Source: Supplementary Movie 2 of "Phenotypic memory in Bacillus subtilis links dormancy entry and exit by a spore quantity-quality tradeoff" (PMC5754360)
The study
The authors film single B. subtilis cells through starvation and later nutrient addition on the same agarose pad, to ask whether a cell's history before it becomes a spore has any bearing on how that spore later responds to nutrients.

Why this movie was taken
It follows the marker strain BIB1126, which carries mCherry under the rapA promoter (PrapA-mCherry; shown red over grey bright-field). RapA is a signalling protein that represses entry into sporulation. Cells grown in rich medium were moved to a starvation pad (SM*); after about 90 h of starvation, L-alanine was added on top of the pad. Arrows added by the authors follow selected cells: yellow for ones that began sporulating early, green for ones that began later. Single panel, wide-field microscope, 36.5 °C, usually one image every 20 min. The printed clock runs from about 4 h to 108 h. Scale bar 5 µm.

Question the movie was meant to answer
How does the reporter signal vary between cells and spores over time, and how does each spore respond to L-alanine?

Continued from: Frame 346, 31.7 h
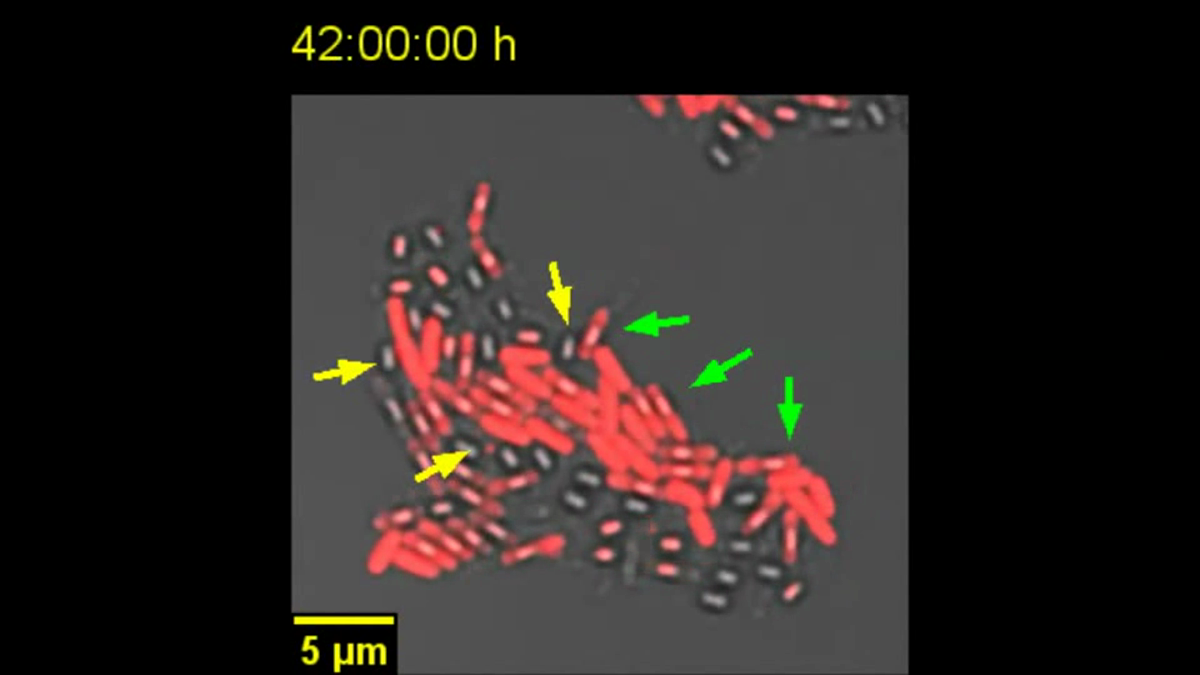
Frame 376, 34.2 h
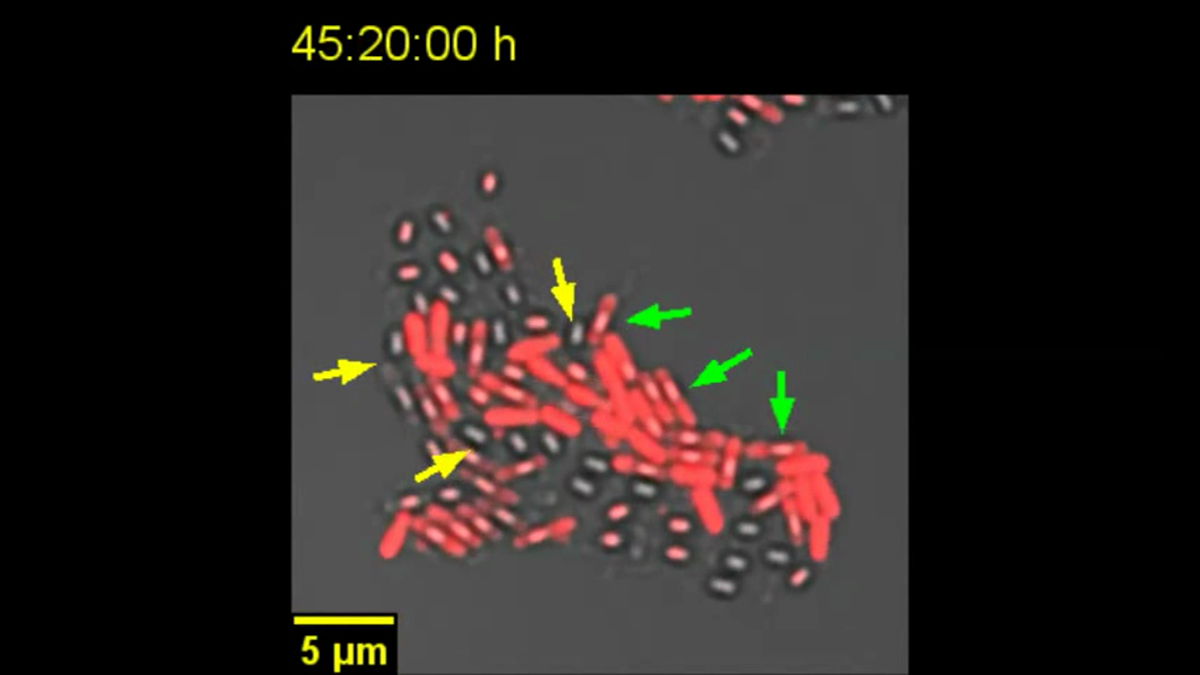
Mother-cell lysis is now moving through the second wave, so spores are released one cell at a time over hours rather than together. At the top of the upper lobe, one mother cell disappears by 42:40 on the clock, and at least two more in the central block shrink to compact, refractile spores between about 43:40 and 45:20. All stay tinted, repeating the pattern that spores from high-reporter cells retain mCherry. The arrowed late cells still hold forespores inside intact mother cells, so they probably committed later than these neighbours.

Bright rods without forespores diverge. At least one vanishes along the lower-left edge without leaving a spore, probably by lysis. In the upper lobe, a long rod folds abruptly by 43:40, probably as daughters hinge at a septum, while rods at the right tip realign and perhaps lengthen slightly. The ghost among the lower-centre spores fades, consistent with slow breakdown of its wall. Early arrowed spores remain refractile and dormant.

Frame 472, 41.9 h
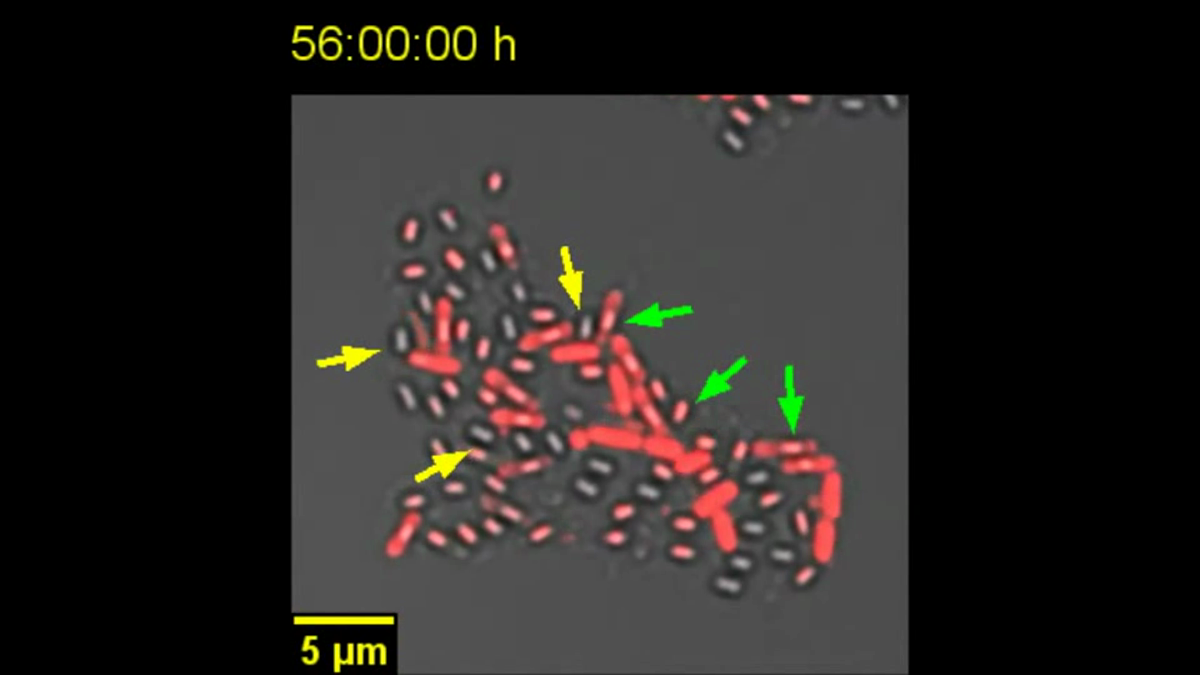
Second-wave spores continue to be released one at a time, at a roughly steady rate, and the timing comes uncoupled from forespore appearance. Free tinted spores rise from about 10 at 45 h to about 24 at 57 h on the clock, a little over one per hour. The middle late arrowed mother cell lyses between 47:20 and 47:40, only about 10 h after its forespore appeared, leaving a compact, tinted spore. Several mother cells along the lower-left edge and right of the central block follow by 56:00, all with the same outcome. The upper arrowed cell, whose forespore appeared earlier, still keeps its mother cell almost 20 h on, as does the right-hand one. My suggestion that unreleased cells committed later was therefore unsafe: mother-cell lysis itself varies, perhaps through differences in late σK activity or autolysin supply.

Forespores newly resolve in a few remaining bright rods, including one at the lower-left corner and one just below the right-hand arrowed cell, so commitment continues. Other bright rods vanish without spores, and one in the upper lobe collapses to a sliver after 54:20. Bright rods below the centre extend as a chain into space left by lysed cells, suggesting slow growth on lysate, though sliding could contribute. Early arrowed spores remain dormant.

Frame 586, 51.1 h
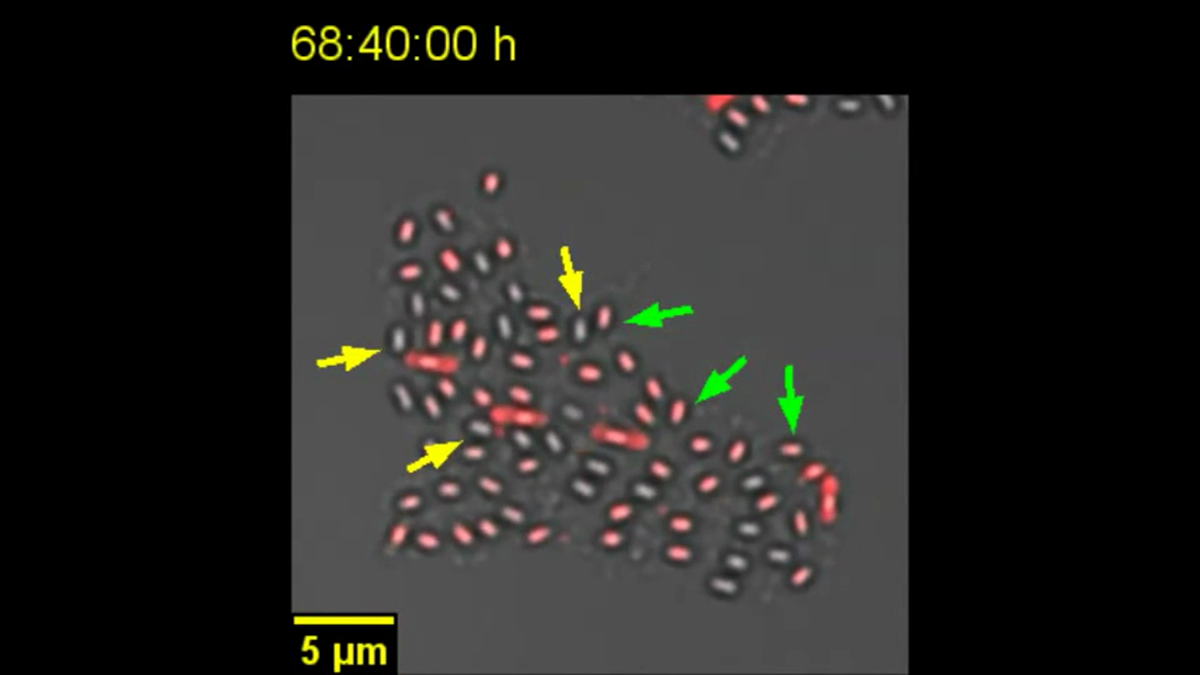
The colony is nearly finished converting into dormant spores, because almost every remaining rod either completes sporulation or dies. The right-hand arrowed mother cell lyses by 57:40 on the clock and the upper one by 58:40, about 22 h after their forespores appeared, so all three late arrowed cells are now free, tinted spores. The lower-left corner rod releases its spore by about 68 h. Only a handful of mother cells remain.

The chain below the centre shows how sister-like neighbours diverge: one rod resolves a forespore by about 62:20, while the others and the round body at its end disappear one by one without spores. Bright rods at the lower centre are also lost, one by 57:20 and its neighbour by about 64:00. At the right tip one rod vanishes by 63:00, while its end-to-end neighbour brings a forespore into view by about 64:00. High rapA reporter therefore still does not predict whether a cell sporulates or lyses; probably some exhaust their energy before completing the programme.

No rod clearly lengthens, so growth on lysate has probably ended. Early spores stay refractile and nearly colourless and late ones tinted, so lysate from dying neighbours triggers no visible germination, and the mCherry difference persists through dormancy.

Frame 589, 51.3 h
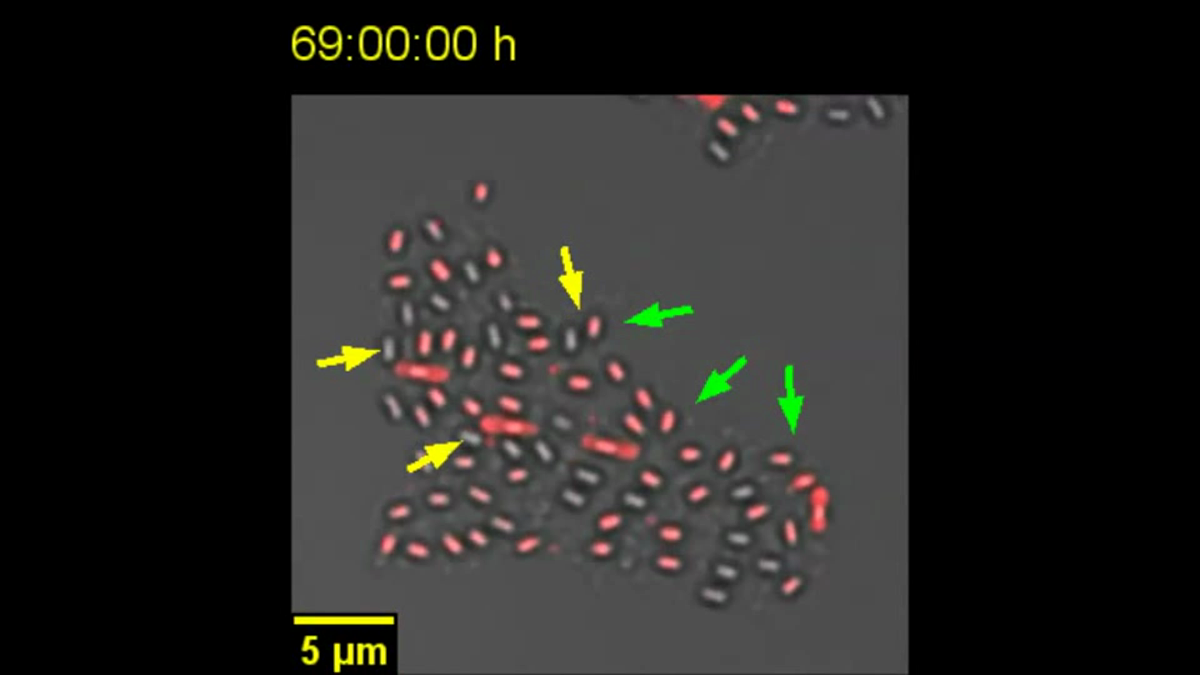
The colony did not visibly change over these 20 minutes. Its cells and spores keep their relative positions, and the shift they share comes from the stage or pad, not from movement of their own. Three mCherry-filled mother cells in the left and central parts of the colony still enclose forespores, and so does the bright rod at the right tip. None lyses or lengthens, as expected now that the easily scavenged food is probably spent and only a few slow cells remain.

The arrowed early spores stay refractile and nearly colourless, and the arrowed late ones stay refractile and tinted, so both classes are holding dormancy. Small mCherry specks without a refractile body also persist between the spores. They are probably remnants of lysed cells, and they suggest that some reporter can outlast its cell outside a spore, so residue on spore coats still cannot be excluded.

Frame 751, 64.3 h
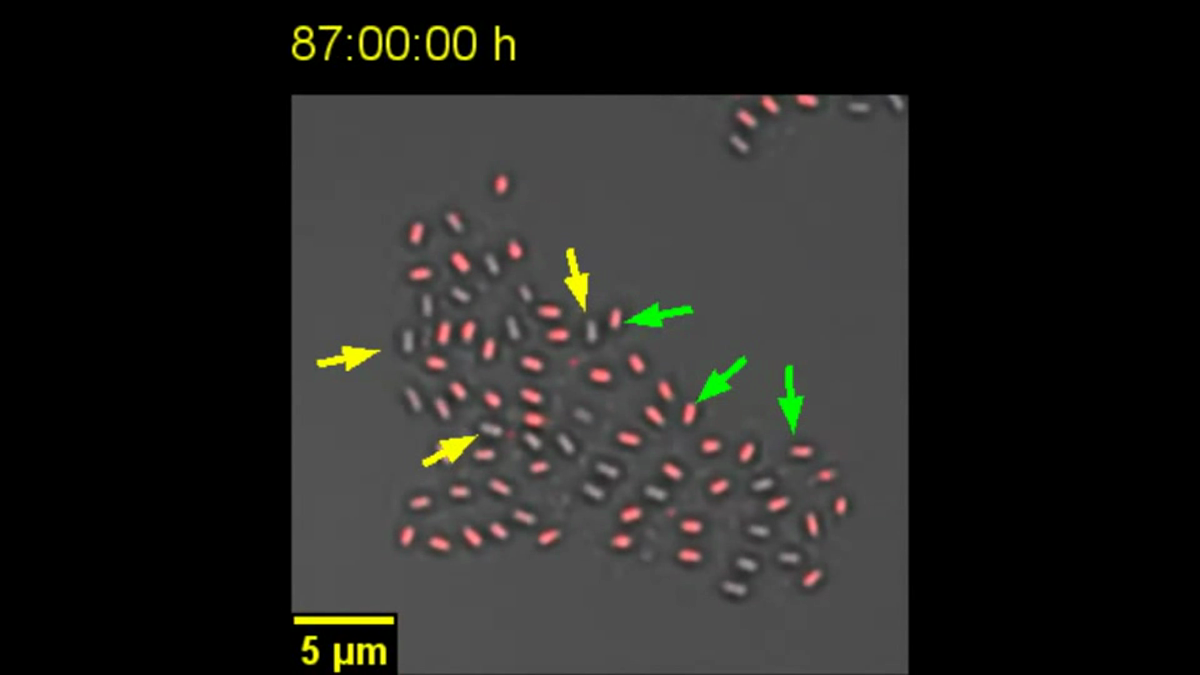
The colony completes its conversion to dormant spores, as the last mother cells lyse one at a time. The one at the right tip goes first, by 70:20 on the clock, the leftmost by 71:20 and the lower-centre one by 72:20, and the central one holds out until just after 84:00. Each leaves a compact, tinted spore; a small mCherry smear beside the last is probably mother-cell residue. Each lysis is abrupt, within one or two 20-minute images, yet they are spread over about 14 h, which again suggests that each cell sets its own timing, perhaps through variable σK activity or autolysin supply.

Arrowed early spores stay refractile and nearly colourless, and late ones refractile and tinted. The reporter difference persists for 18 h, as expected where dormancy prevents dilution by growth and largely halts protein turnover. Both classes thus await L-alanine ungerminated, although late spores have had less time to age after release.

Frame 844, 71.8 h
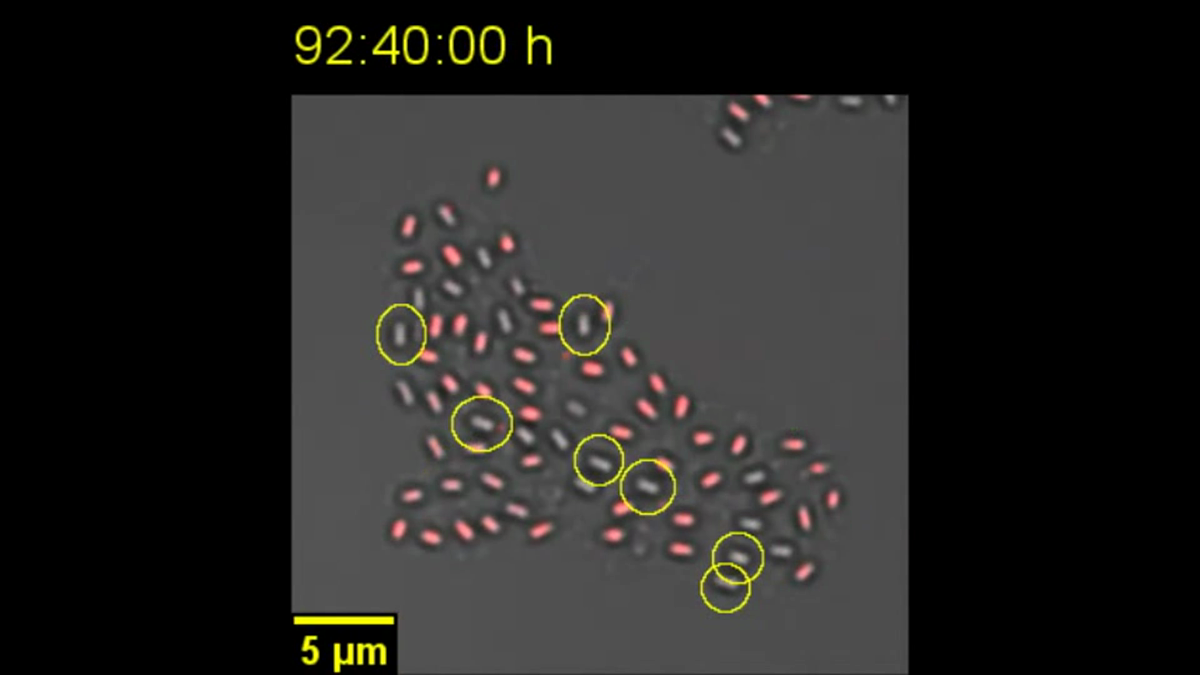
The colony has become a stable population of dormant spores: over nearly six hours by the clock, which then holds at 92:40, none germinates, lyses or grows. Every spore that can be followed stays compact and refractile, so cores probably remain dehydrated and loaded with dipicolinic acid. L-alanine was due at about 90 h, but its exact arrival is not marked. If it has reached the spores, they are still in the lag before visible germination, when GerA must sense enough of it to trigger dipicolinic acid release and cortex hydrolysis.

The authors now circle seven spores, all nearly mCherry-free, including the three arrowed early ones. The circles probably pick out spores to watch for a response, but they show no response yet. Several other low-mCherry spores are left uncircled, and some carry an intermediate tint, so inherited reporter forms a range, and low reporter alone need not define one germination behaviour.

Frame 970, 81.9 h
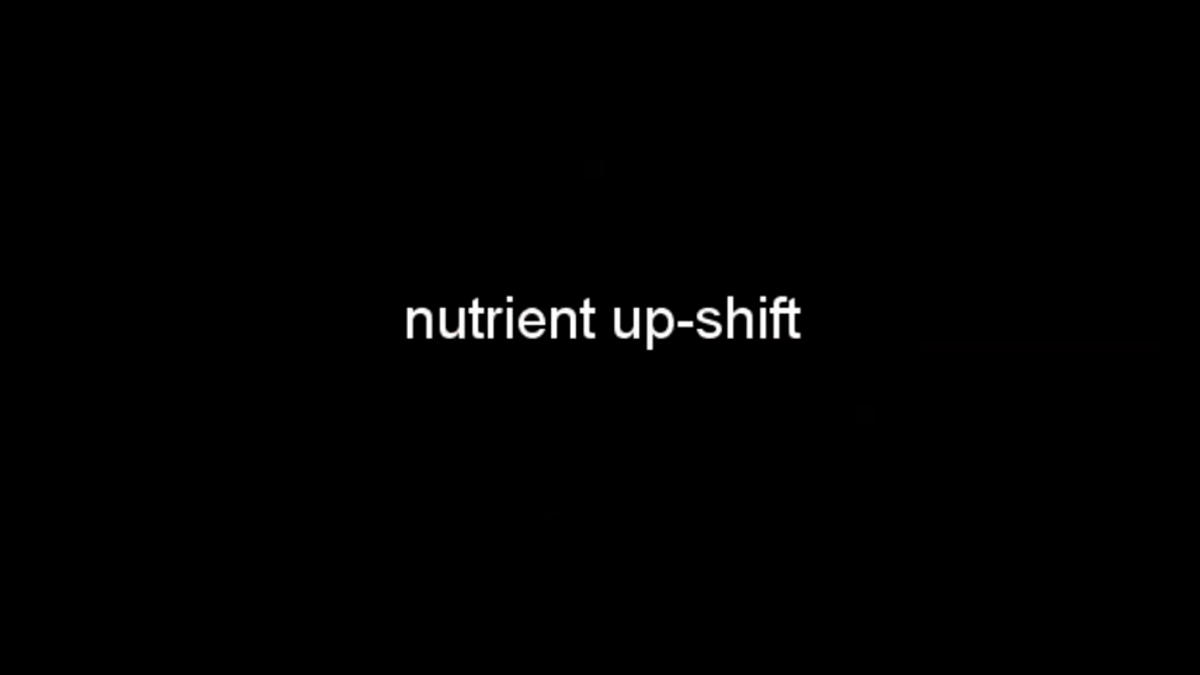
The spores remain dormant up to the last image at 92:40 on the clock, where the clock is held and nothing changes; a caption then announces the nutrient up-shift. This places L-alanine addition after the spores last seen, so my earlier suggestion that they might already be in a germination lag was probably wrong. Their quiet is better read as the baseline without added germinant: refractile, low-mCherry and high-mCherry spores alike stayed ungerminated despite lysate from dying siblings.

No cells are visible during the caption, so nothing can be said yet about their response. L-alanine must next diffuse through the pad, cross the coat and cortex, and bind GerA in the inner membrane. If all spores receive it at about the same time, differences in when they lose refractility should reflect the spores themselves, such as receptor number or dormancy depth. The circled low-mCherry spores are the ones to compare with their high-mCherry neighbours.

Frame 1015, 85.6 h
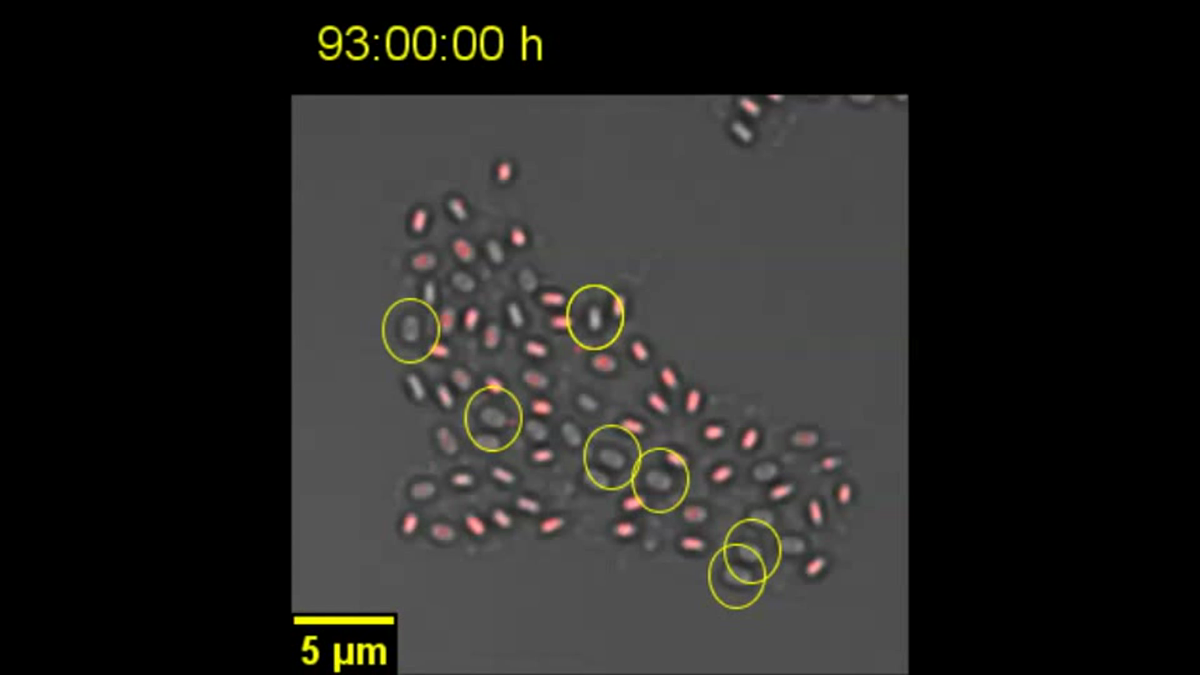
L-alanine has broken dormancy in a large fraction of the spores, unevenly. By 93:00 on the clock, 20 minutes after the last dormant image, six of the seven circled low-mCherry spores have turned from compact and refractile to grey and slightly swollen. In other work, this follows GerA signalling: SpoVA channels release dipicolinic acid, then CwlJ and SleB digest the cortex so the core can rehydrate.

Low-mCherry spores lead: about 15 of the 19 that were clearly refractile have germinated, against about 13 of 51 mCherry-bearing ones. The link is not strict: the upper circled spore and three other low-mCherry spores stay bright, and ten of the germinated spores were as strongly tinted while dormant as their refractile neighbours; they look paler now partly because the bright refractile core no longer adds to the tint. These germinated spores keep mCherry in their middle, favouring reporter in the core over coat residue.

Sporulation history thus correlates with early germination, perhaps through germinant receptor levels or coat permeability; rapA itself need not be the cause. No outgrowth is visible yet.

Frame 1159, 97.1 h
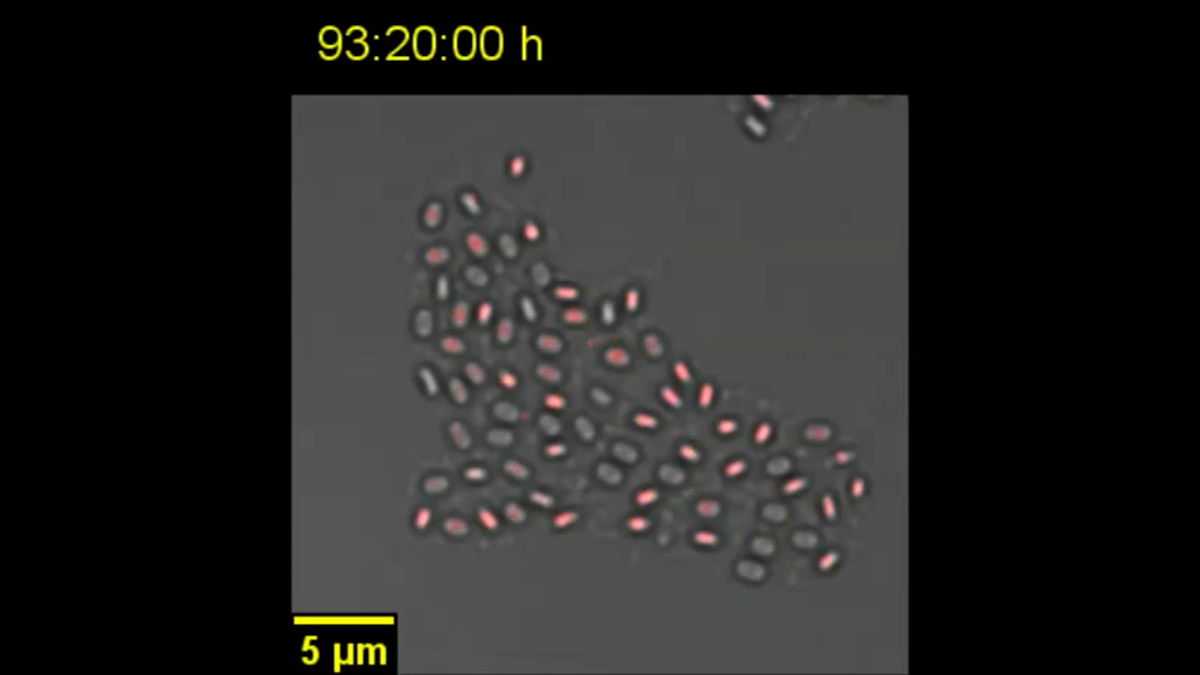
Germination spreads further among spores that carry mCherry, so for these spores inherited reporter goes with a delay rather than a block. Over these 20 minutes by the clock, about eight more tinted spores lose refractility and become grey and broader, including ones at the top left, along the left side, at the right shoulder of the upper lobe and near the lower-left edge, which brings the total to about 21 of 51. They keep mCherry inside, again consistent with reporter held in the core. Most of the strongest mCherry spores remain refractile, so a block in some of them is not excluded.

Low reporter does not guarantee speed: the upper spore that had been circled and three other nearly mCherry-free spores stay dormant, and no further low-mCherry spore germinates in this interval. Such neighbours probably receive similar L-alanine, so GerA abundance, coat permeability or cortex state may set each lag.

The germinated spores are broad and grey, but none elongates. Outgrowth needs renewed metabolism and synthesis, probably fuelled here by L-alanine itself.

